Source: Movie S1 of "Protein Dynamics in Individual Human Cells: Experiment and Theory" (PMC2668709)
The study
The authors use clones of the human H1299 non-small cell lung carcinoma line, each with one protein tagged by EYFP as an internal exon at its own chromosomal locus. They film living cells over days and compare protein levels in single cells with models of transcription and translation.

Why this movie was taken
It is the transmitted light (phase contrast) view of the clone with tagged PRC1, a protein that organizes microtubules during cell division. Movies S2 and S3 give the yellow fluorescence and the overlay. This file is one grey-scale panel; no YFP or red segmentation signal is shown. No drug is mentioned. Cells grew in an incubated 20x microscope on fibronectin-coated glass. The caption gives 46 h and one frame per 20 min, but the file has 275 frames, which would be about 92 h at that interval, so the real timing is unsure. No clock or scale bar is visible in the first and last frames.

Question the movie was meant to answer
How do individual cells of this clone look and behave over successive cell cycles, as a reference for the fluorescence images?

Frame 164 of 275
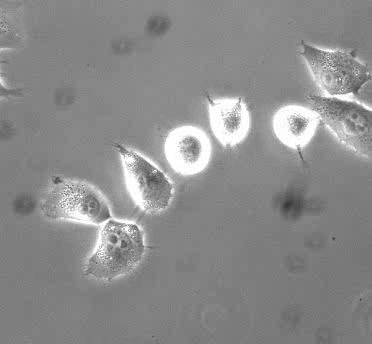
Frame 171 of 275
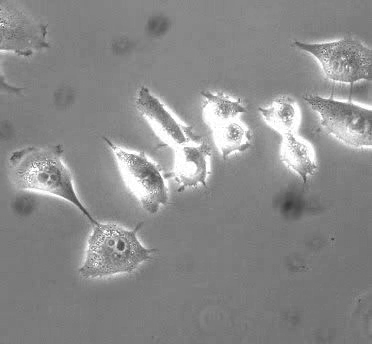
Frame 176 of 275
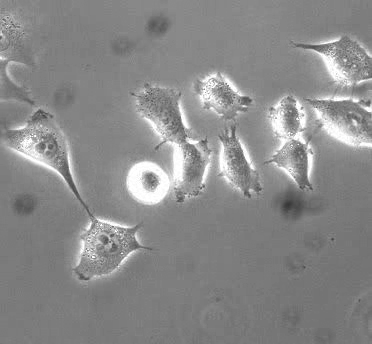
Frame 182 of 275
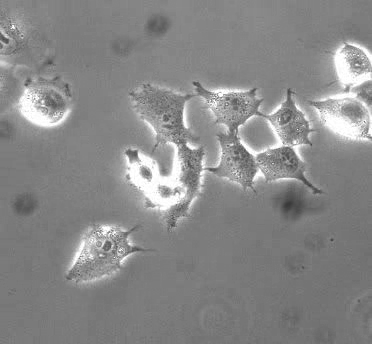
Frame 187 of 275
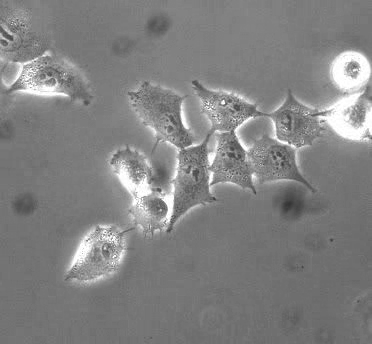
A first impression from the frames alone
Division order runs roughly from the chain's interior outward to its ends. Seen, using cleavage times from the notes: cell 3 at 166, cell 4 at 168, cell 5 at 169, cell 2 at 180, cell 7 at 191, cell 6 at 199, cell 1 at 206. The order is nearly monotonic outward from the middle. Birth order explains part of it, since cells 4 and 5 come from the first mother. In both asynchronous sister pairs (3 and 6; 2 and 1), the more interior sister divided first, although both sisters are about the same age. Inference: neighbour contact, local tension, shared medium, or cues from an already rounded neighbour may shift G2 length or mitotic entry. With seven cells and one chain, chance is a real alternative. The notes report clustering but not this spatial order.

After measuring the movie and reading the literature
Inside-out division order mostly follows birth order
Seven neighbouring lung cancer cells divided roughly from the middle of their row outward, but older cells happened to sit in the middle, and only two of three sister pairs fit an effect of position, so this one row gives no good evidence for one.

No direct test of position was possible: contacts were judged by eye, no birth-matched second chain exists in the movies opened, and the only fair permutation has eight outcomes. What follows concerns seven cells in one row.

These H1299 cells divide within forty frames, roughly from the middle outward: C 166, E 168, D 169, B 180, G 191, F 199, A about 206. The reader's times are right, except that cells 4 and 5 are swapped. No frames are duplicated.

Much of the order is pedigree. D and E were born near frame 14, C and F near 22, A and B near 40. In these six cells, distance from the centre follows birth (rho 0.86). A naive shuffle gives p 0.021; swapping only sisters gives 0.25, where 0.125 is the lowest possible. Cycle length does not clearly rise with distance (rho 0.26 or 0.60, neither significant). The interior sister was first in two of three pairs; the third is reversed by a single frame.

The right end of the row is the image border. F touches E and G there, and E reached its place between D and F only around frames 86 to 100. Yet F has the longest cycle, 177 frames, so few contacts is a poor explanation for it. Cell A, the free end, was joined by a roaming cell for about twenty frames.

The companion fluorescence movie adds a weak hint. Nuclear PRC1 in A trails its sister B at seven of eight levels. In F it leads its sister C at four of five, yet F divides 33 frames later. The delays may arise at different stages. Against this, A and B are equal at one level, F trails C at the highest, near saturation, and F lies on the border. PRC1 is not a phase marker.

Cycle lengths vary by 8.8%, near the 9.3% of the paper's PRC1 clone. However, the mean, about 26 h at an inferred 10 min per frame, exceeds the published 21.6 h, and gaps of 26 and 33 frames are large for sisters, which usually resemble each other. A and F also have the longest cycles of the six. These points favour the reader. A cluster in S7 divided outer cells first, without matched births; S4 is uninformative on order.

The paper's parts that I opened do not treat division order. In MDCK, dense cells have longer G2, opposite to this order.

The order is seen. Birth order and sister variation are the likeliest account; a position effect is unsupported, not disproved.

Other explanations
1) Fewer contacts, or tension, lengthening the cycle of outer cells: about 10%. For: A has few neighbours and a cycle 26 frames longer than its sister; A and F are the longest of 6. Against: F has several neighbours and the longest cycle; interior-first in only 2 of 3 pairs; the density effect known in MDCK has the opposite sign, dense cells having longer G2, although tension there could act either way in a sparse chain. Not tested directly.
2) A rounded neighbour triggers mitosis: about 5%. For: C, E and D round and cleave within 3 frames of each other. Against: D and E are same-age sisters; B, beside C, cleaves 14 frames after it and F, beside E, 31 after it. Not tested by intervention.
3) Shared medium or a common time cue, and misread times or lineage: about 5% together. A uniform timing error cannot alter the order; no duplicate frames. Lineage was read by eye through crowded frames 22-35, a residual risk for C-F.

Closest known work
Nearest: PMC6423720 (passages opened). Phase durations vary independently within a human cell, correlate between sisters, and sister differences in one phase do not predict those in another. Same: it allows sisters to differ at different stages, as A-B and F-C may. Differs: other cell types, no position.
PMC7617330 (passages opened): in MDCK, density and E-cadherin tension control G2 length. Same: neighbours can shift mitotic entry. Differs: monolayer, and dense cells are the slower ones.
PMC6039982 (passages opened): A549 lineage trees under toxin, sister correlations; no chain position.
PMC9822260 (abstract only): inherited factors and interdivision time correlations. PMC9708068 (abstract only): organoid sisters behave alike.
Left as new: only the description of this one row, with 2 informative sister pairs. None of the passages read reports interior-first division in a sparse chain.

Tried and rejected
Rank test against all orders (p 0.021): rejected as the null, because birth is not exchangeable; free centre p 0.052; sister swap p 0.25 with a floor of 0.125.
Automatic segmentation of S2 failed on a script error; replaced by hand-anchored discs, checked by overlay. D is contaminated by a midbody remnant near frame 82. Levels below 40 are unusable for C, D and all low levels for F, because tracking starts at 60.
S7: in a cluster at 155-182 the tip cell divides about 182, the lower cell about 193, the two between at about 243 (probably sisters born at 81, lineage ambiguous around 104-120). Outer first in 2 of 2, births not matched.
S4: the two large cells at the ends of a three-cell chain, probably both born about 28-32 but of uncertain identity, divide at about 204 and 224. One stays rounded about 40 frames, so part of that gap is a long mitosis; this weakens it as an example of ordinary asynchrony.
Next generation in S1: not testable, the movie ends first.

